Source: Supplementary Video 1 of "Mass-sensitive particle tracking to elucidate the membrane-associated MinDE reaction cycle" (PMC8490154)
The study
The authors use interferometric scattering (iSCAT) microscopy to detect single unlabelled proteins diffusing on a supported lipid bilayer, and develop image processing to track them and estimate their mass. They apply it to the E. coli Min proteins.

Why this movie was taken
It compares two ways of removing the static scattering background. There are no cells and no fluorescent label. One particle of biotinylated aldolase is attached to a biotinylated bilayer via divalent streptavidin. Grey level is iSCAT contrast relative to the estimated background; contrast scales with molecular mass. Left panel, "sliding mean": by the text, an averaged image is compared with the average of its preceding frames, as in standard mass photometry of landing molecules. Right panel, "sliding median": each frame is divided by the pixel-wise temporal median of the frames around it. The printed clock runs from 0.00 to 1.79 s over 180 frames. There is a scale bar at lower right; its length is not given in the material seen.

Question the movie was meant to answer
How does the image of a single moving particle compare between the two background-removal methods?

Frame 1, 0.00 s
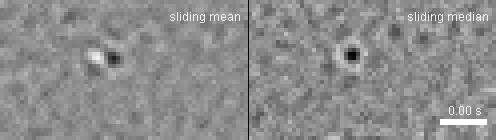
A single protein complex is drifting in a fluid sheet of lipid. Biotinylated aldolase, normally a soluble tetramer of roughly 160 kDa, is tethered here through divalent streptavidin to biotinylated lipids. The lipids exchange places continually under thermal agitation and carry the complex with them, so it should wander randomly in the plane, with the lipid anchor and membrane viscosity probably setting its speed. No enzymatic chemistry is being followed; aldolase serves as a known mass on a mobile anchor, a stand-in for Min proteins on the membrane. The unlabelled protein is detectable because light it scatters interferes with light reflected at the glass surface, and the signal grows with its mass. The test is whether that signal survives when the molecule moves instead of landing and staying put.

At the start the complex is already bound, and the median background gives one compact dark spot with a pale interference ring, as expected for an object far smaller than the optical resolution. The sliding mean gives a dark spot beside a bright one, with the median's position lying between them: one averaged image is compared with an earlier one, implying that the complex is passing from the bright side toward the dark at about this moment. A single frame cannot establish its diffusion rate, and without a calibration the contrast gives no mass.

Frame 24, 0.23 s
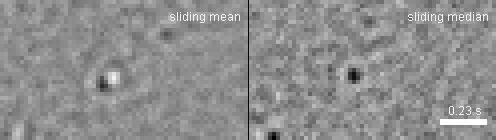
The complex keeps wandering in the fluid bilayer. Its path doubles back before ending about 0.4 scale-bar lengths from the start, as expected if thermal lipid motion drives it. The sliding-mean signal weakens at 0.04 s and is almost absent at 0.20 s, while the median spot persists. The complex's earlier and later positions probably overlap there and cancel. Dark-bright pairs change orientation as the complex changes direction, so their contrast depends on motion as well as mass.

The complex is not always alone. At 0.08 s the median shows two similarly dark spots, about 0.45 scale-bar lengths apart, and together they hold roughly twice the usual dark signal. A single molecule split by a jump would share its signal, so a second scatterer of similar strength was probably present. It is missing in the frames before and after, although both sites lie more than a scale bar inside the field. A molecule confined to the bilayer could hardly cross that distance unseen, so a brief touchdown from solution is likelier. The next spot lies midway between the two, so which one continued is uncertain, and its undoubled darkness gives no sign that they bound together. From 0.20 s another dark spot moves along the lower edge, probably a further tethered complex entering the field.

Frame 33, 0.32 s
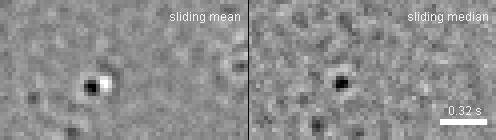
The tethered complex moves unevenly, as expected for a molecule pushed by random lipid collisions. In the median record it barely shifts until 0.26 s, takes a short step by 0.28 s, holds until 0.30 s, then jumps about a quarter of a scale bar within 0.02 s. Pauses like this arise by chance in free diffusion, so they need not mean transient trapping. The spot stays compact and dark throughout, suggesting the complex remains intact and bound.

The sliding-mean pair turns as the direction of travel changes. At 0.32 s its bright half lies where the median placed the complex at 0.28–0.30 s, supporting the reading as a subtracted past position. Its dark half reaches the new site before the median spot does, probably because the averaging windows are offset in time.

The second particle is visible in nearly every frame, mostly at the lower edge, then just inside the field, so a single diffusing molecule fits well. It travels about one scale-bar length, roughly three times farther than the complex, perhaps by chance or through a looser tether.

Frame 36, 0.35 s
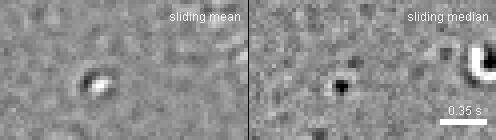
The tethered complex is in another pause. Its median spot shifts by less than a tenth of a scale bar, an ordinary lull in lipid-driven diffusion, and stays dark, so its bound mass appears unchanged. In the sliding mean the dark half fades to a crescent while the bright ghost persists. The present average is probably smeared or partly cancelled by overlapping past positions, so this fading does not mean protein loss.

A much stronger scatterer is at the right edge by 0.35 s, with a broad bright ring that a single aldolase complex does not show here. Only faint contrast preceded it, so it arrived within about 0.01 s. A lipid vesicle or protein aggregate drifting close to the membrane is likely, but one frame cannot show whether it is bound.

The lower particle slips back toward the edge, consistent with one diffusing molecule. Its spot has roughly two-thirds of the complex's contrast, which qualifies my earlier label of a further tethered complex. Streptavidin alone is an unlikely explanation: in the study's recording of standard proteins it hardly rises above noise, although display scaling may differ. A smaller assembly, or an aldolase complex blurred by faster motion, fits better.

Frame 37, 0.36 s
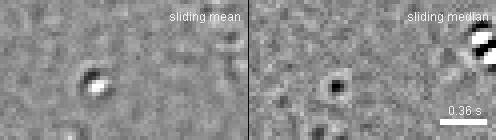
The strong scatterer at the edge is probably a vesicle or aggregate moving freely just above the bilayer. Within 0.01 s its dark core and bright ring give way to alternating bright and dark lobes, with brightness where the core had been. In iSCAT, a height change of roughly 100 nm can reverse contrast by shifting the scattered light's phase, and a small vesicle can diffuse that far in this time. Sideways movement during averaging could also mix several positions, so height is not proven. Either way, this favours a mobile visitor over a firmly bound one, and its changing sign cannot be read as changing mass.

The aldolase complex takes a small step, about a tenth of a scale bar, and remains compact and dark in the median, so its anchor and bound mass seem intact. Its sliding-mean dark half strengthens again while the pair rotates, supporting the view that the earlier fading was partial cancellation. The fainter lower particle barely moves.

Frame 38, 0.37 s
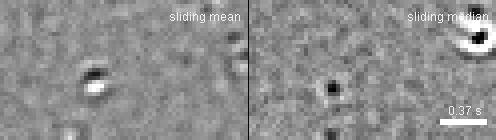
The strong scatterer is still moving in and out of optical phase, more like a vesicle or aggregate hovering near the bilayer than a fixed protein. Within 0.01 s its dark core and broad bright ring return, with the dark core close to where its upper bright lobe had been. A change in height could explain this reversal, but sideways movement could too. The sliding mean shows only weak contrast there, probably because its averaging blends these opposing signals.

The aldolase complex shifts by less than a tenth of a scale bar and stays compact and dark in the median, consistent with an intact tether and unchanged bound mass. That step runs nearly across the axis of the sliding-mean pair, so the pair reflects a longer or offset stretch of its path.

At the lower edge, one darker spot now lies between two earlier faint ones. If it is the same lower molecule, it jumped about a quarter of a scale bar; a second molecule remains possible.

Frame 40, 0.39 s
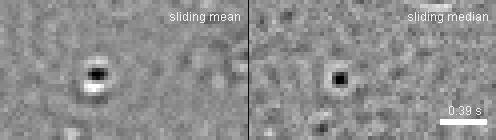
The strong scatterer has moved off, as a vesicle or aggregate diffusing freely in solution would. In the median, its core moves roughly 0.8 scale-bar lengths toward the upper edge within 0.01 s, and by 0.39 s only a bright strip remains there. The tethered aldolase complex covers about 0.14 per step, and membrane viscosity probably accounts for much of that gap. This strengthens the case for an unbound visitor and shows that sideways motion contributed to its changing pattern. The sliding mean never shows it strongly, probably because averaging blurs so brief a passage.

The aldolase complex takes two modest steps totalling about a quarter of a scale bar, and its compact dark spot suggests that tether and mass are unchanged. It moves toward the sliding mean's dark half, which stays nearly still and grows darker, supporting a time offset between the two averages.

The lower particle disappears at 0.38 s, then a fainter spot returns nearby. A brief exit or motion blur would explain this without detachment.

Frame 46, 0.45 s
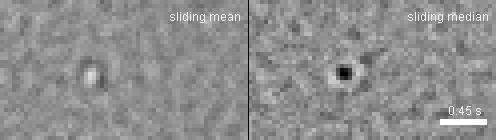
The tethered aldolase complex is in another slow stretch of its lipid-driven walk. It ends about 0.2 scale-bar lengths from its 0.39 s position, and most of that comes from two small steps, at 0.40 and 0.42 s. After that it barely moves until a slight return at 0.45 s, a lull that chance diffusion can explain without trapping. Its median spot briefly weakens at 0.41 and 0.43 s but recovers each time, so noise or motion blur is likelier than loss of protein.

The sliding mean would mislead here. Its dark half fades from 0.43 s, leaving mainly a bright ghost near where the median had the complex at 0.39–0.41 s, although the molecule is still bound. Slow movement probably makes the present and past averages overlap and cancel, leaving a remnant that does not report mass.

The vesicle-like visitor's last trace leaves the upper edge by 0.42 s. The lower particle fades at the lower edge and is not clearly seen afterwards; it may have left the field, so detachment is unproven.

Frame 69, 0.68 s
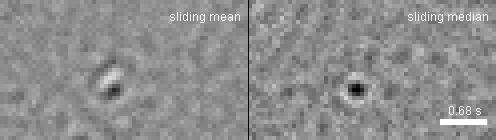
The tethered complex resumes its lipid-driven walk and changes direction by chance. In the median it drifts roughly 0.4 scale-bar lengths one way by 0.56 s, slips slightly back, then moves about 0.3 nearly at right angles between 0.64 and 0.68 s. The lull near 0.45 s therefore did not mark lasting immobilisation. Its spot is weaker at 0.64 s but recovers by 0.68 s, so blur or noise is likelier than lost protein.

The sliding-mean pair strengthens as the complex drifts steadily, almost vanishes at 0.60 s around the reversal, then reforms along the new direction. For shifts smaller than the optical spot, subtraction gives a signal that grows with displacement, so it reports motion mixed with mass. Its dark half repeatedly marks where the median spot will be about 0.03–0.04 s later, strengthening the idea of a time offset.

No second bound complex is convincingly visible.

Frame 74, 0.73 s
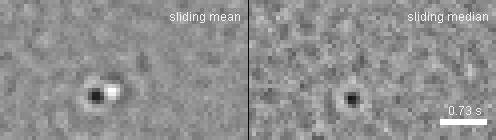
The tethered complex turns back on itself, as random lipid collisions allow. In the median it creeps about 0.2 scale-bar lengths one way by 0.71 s, then covers roughly 0.35 back and toward the lower edge in two steps. At 0.72 s its spot is weaker and stretched along that path, then compact again at 0.73 s. This is the clearest evidence so far that fast movement within an averaging window dilutes contrast without protein being lost.

The sliding-mean dark half fades at 0.69 s, then by 0.70 s sits near where the median places the complex at 0.73 s, again about 0.03 s ahead. The pair strengthens as its halves separate, with the bright ghost over the turning point, so displacement still sets much of its contrast.

A second dark spot touches the lower edge at 0.72 s and is clear in the median for that frame only. The sliding mean's earlier dark patch there does not confirm it independently, because both panels come from the same raw images. Another bound particle may have briefly grazed the field, but a fluctuation is not excluded.

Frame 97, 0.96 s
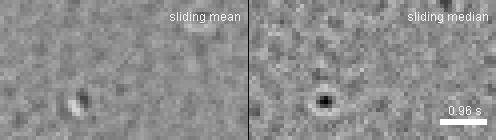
Random lipid collisions carry the tethered complex one way, then let it linger. In the median it travels about 0.7 scale-bar lengths in one direction by 0.84 s, then doubles back repeatedly in shifts of roughly 0.1–0.3, ending close to that turning point. Chance alone can produce both phases. Its spot stays dark and returns to a compact form after small changes in shape, so nothing suggests lost aldolase or detachment.

The sliding-mean timing is now clearer. Its bright ghost averages the complex's positions over roughly the previous 0.06 s, and its dark half averages those over the next 0.05 s. The pair therefore reports displacement between times about 0.065 s apart, and it shrinks and rotates once the molecule doubles back.

A fainter dark spot appears near the upper edge in seven successive median frames, from 0.88 to 0.94 s, and shifts about 0.45 scale-bar lengths along it. That continuous drift favours a second bound molecule over noise. It spreads at a pace similar to the main complex, so its weaker contrast suggests a lighter particle more than a faster one.

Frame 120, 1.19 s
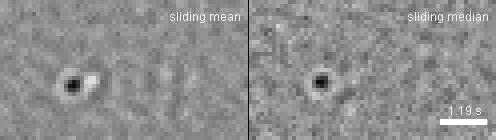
Lipid collisions keep turning the tethered complex, so it travels much farther than it gets. Followed frame by frame, the median spot covers roughly 2.8 scale-bar lengths, yet ends only about 0.4 from its 0.96 s position. Between 1.00 and 1.04 s it slips nearly 0.3 toward the lower edge and comes straight back, so its matching start and end points are not a pause. It then zigzags in moves of 0.15–0.3 and crosses about 0.4 between 1.15 and 1.19 s. Chance diffusion explains this unevenness without a change of anchor, and the spot, which weakens briefly during the fast move at 1.18 s, gives no lasting sign of lost protein.

That last move shows when the sliding mean succeeds. At 1.15 s its dark half is faint and stretched, probably smeared by fast motion, but already lies near the median's 1.19 s site. By 1.19 s it is compact, ringed and about as dark as the median spot, while the ghost marks the 1.15 s position. Once present and past separate, they cancel less, so contrast recovers without added mass.

The fainter upper molecule is not convincingly visible after 1.00 s and probably left the field.

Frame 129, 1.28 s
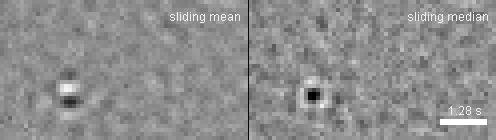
The tethered complex pauses, then drifts on through the fluid bilayer toward the lower edge, ending about 0.3 scale-bar lengths from its 1.19 s position. In the median it hardly moves until 1.20 s, slips briefly back, takes two steps of 0.1–0.2 by 1.25 s, rests, then moves about 0.15 between 1.26 and 1.28 s. Chance lipid collisions suffice, and the spot stays compact and dark, so bound mass appears unchanged.

The sliding-mean ghost adds a refinement to my earlier emphasis on displacement. It is faint and spread at 1.22 s, probably because its subtracted past covers the fast crossing before 1.19 s. It is bright and compact by 1.24–1.25 s, near where the complex had paused, although the pair's halves are then closer together. Its strength therefore probably reflects dwell time as well as separation. By 1.28 s the dark half is flattened beside the ghost, consistent with partial cancellation. It lies closer to the lower edge than the median spot, so the established lag predicts further movement that way.

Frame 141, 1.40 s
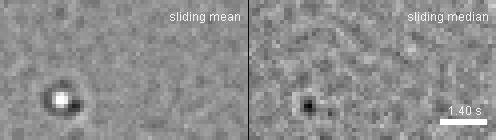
The tethered complex turns back, then lingers. In the median it moves about 0.2 scale-bar lengths, sideways and toward the lower edge, by 1.30 s, as the sliding-mean lag predicted. It then reverses, covering about 0.3 in 0.02 s by 1.33 s, and from 1.34 to 1.39 s stays within roughly 0.05 scale-bar lengths before stepping about 0.15 by 1.40 s. No earlier lull was so tight. Random collisions may simply have balanced, but a brief hold, perhaps at a bilayer defect or by contact with the glass, is possible. Its spot is less sharply defined during the turn and after the last step, but dark and evenly ringed during the pause. Motion blur explains this better than protein leaving and returning.

The pause gives the clearest support yet for the timing and dwell-time readings. At 1.32 s the sliding mean shows a nearly ghost-free dark spot at the pause site, probably because the subtracted past was smeared by movement. At 1.40 s the same site appears inverted, as a bright spot with a dark ring, about 0.08 s later. One bound molecule thus yields opposite contrasts without any change in mass. The weak dark half beside it probably reflects a smeared present position.

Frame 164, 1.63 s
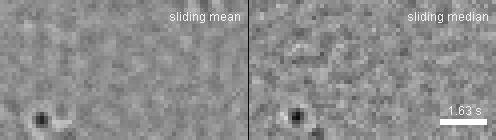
The tethered complex keeps reversing in the fluid bilayer. In the median it covers about 2.7 scale-bar lengths frame by frame but ends only 0.3 from its 1.40 s position. It moves about a third of a scale bar between 1.50 and 1.52 s, rests until 1.56 s, then travels about half a scale bar by 1.63 s. Its spot weakens at 1.51 s and again at 1.58–1.60 s but recovers each time, which fits motion blur or noise better than lost aldolase.

A second scatterer behaves quite differently, about 1.2 scale bars nearer the upper edge. It appears abruptly in the median at 1.45 s, with roughly two-thirds of the complex's contrast, and is gone at 1.50 s. Through those five frames it holds within about 0.01 scale-bar lengths, whereas the complex typically wanders a quarter of a scale bar in that time. It therefore was not drifting with the lipids. A molecule that touched down from solution and stuck briefly, perhaps at a bilayer defect, is likelier than a tethered one pausing. In the sliding mean the same site goes dark, blank, then bright, as the visit passes from the later average into the earlier one.

At 1.59 s the sliding mean's dark half is faint and falls short of the median's 1.63 s site, probably because the fast move smeared it. Another particle may be grazing the lower edge at 1.63 s.

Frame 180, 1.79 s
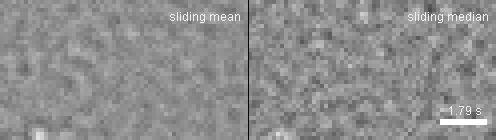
Lipid-driven diffusion carries the tethered complex to the lower edge and out of view. In the median it moves in steps of about 0.1–0.2 scale-bar lengths, reaching the edge by 1.71 s and following it until 1.77 s, when its dark core is cut by the border. It is gone at 1.78 s, and by 1.79 s only a pale patch remains, probably part of the interference ring of a complex just outside. Being caught across the border makes an exit much likelier than detachment.

The sliding mean follows the established lag. Its dark half at 1.68, 1.71 and 1.74 s marks the median's next sites about 0.03 s later, and it is already missing at 1.76 s, while the median still shows the complex. A bright ghost persists to 1.79 s near the complex's 1.74 s position: a record of a molecule no longer there.

The possible lower particle at 1.63 s is not seen again. A single-frame visit would leave only a diluted ghost, so it remains unconfirmed. A fainter spot at the upper edge at 1.72–1.74 s may be another bound molecule grazing the field.

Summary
A biotinylated aldolase complex, held by divalent streptavidin, rides on a fluid lipid bilayer. Thermal motion of the lipids carries it in a random walk, probably slowed mainly by membrane viscosity at its anchor. It is already bound at 0.00 s and stays in view until 1.77 s. It reverses often, so its path is much longer than its net displacement. Its mean squared displacement grows in proportion to time from 0.02 to 0.20 s, as simple diffusion predicts, at about 0.38 scale-bar lengths squared per second. Its median spot weakens briefly during some fast moves but recovers, giving no sign of lost protein. The core often reaches the display's black limit, so a gain in mass would be harder to see. It reaches the lower edge by 1.71 s and is cut by the border at 1.77 s, so it probably left the field still bound. Fainter particles, some probably bound molecules and some brief visitors, come and go, and a much stronger scatterer, probably a vesicle or aggregate, passes from 0.35 s and leaves its last trace at the upper edge by about 0.42 s. Without the scale-bar length or a contrast calibration, neither an absolute diffusion coefficient nor a mass follows.

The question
The movie answers this clearly. The sliding median usually shows one compact dark spot with a pale ring (0.00, 0.68, 1.19 s), and its displayed contrast varies by about a tenth. The sliding mean behaves as the average of the next five frames minus the average of the previous six, and this rule rebuilds it well from the median panel. It therefore subtracts the molecule's recent past, giving a dark-bright pair that rotates with its direction. The pair nearly cancels at 0.20 and 0.60 s and inverts at the pause site between 1.32 and 1.40 s. Its dark half varies about fivefold, and a bright ghost outlasts the molecule at 1.79 s. Sliding-mean contrast therefore mixes mass with motion and dwell time. A related study on dynamin gives the same reason for preferring the median, and found that median windows that are too short reduce the contrast of slow particles [PMC8490153]. That limit was not tested here. The median still blurs fast steps (0.72 s), and mass accuracy is not shown.

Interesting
First, the strong scatterer reverses contrast within 0.01 s (0.35–0.37 s) and crosses the field edge quickly. A vesicle or aggregate hovering above the bilayer is likely, but height and sideways motion are not separated (moderate confidence). Filtering the protein, washing the chamber, or adding a lipid dye would test its identity.

Second, the particle near the lower edge is fainter and covers about 1.5 scale-bar lengths along it between 0.20 and 0.37 s, farther in that direction than the complex manages in any such interval. Streptavidin alone looks unlikely, because it hardly rises above noise in the study's standards recording. A smaller protein assembly, or a complex with fewer lipid anchors, could explain it; other membrane proteins are reported to slow as they bind more lipids [PMC8490153] (low confidence). Varied biotin density and joint mass-diffusion measurements on many tracks would help.

Third, some molecules may be held briefly. The complex stays within 0.05 scale-bar lengths at 1.34–1.39 s, a pause that simulated simple diffusion produces in only about 1–4% of tracks this long, and a fainter visitor at 1.45–1.49 s does not drift at all. Bilayer defects or contact with the glass could do this (low confidence for the complex, moderate for the visitor). Checking whether pause sites recur across many molecules would test it.

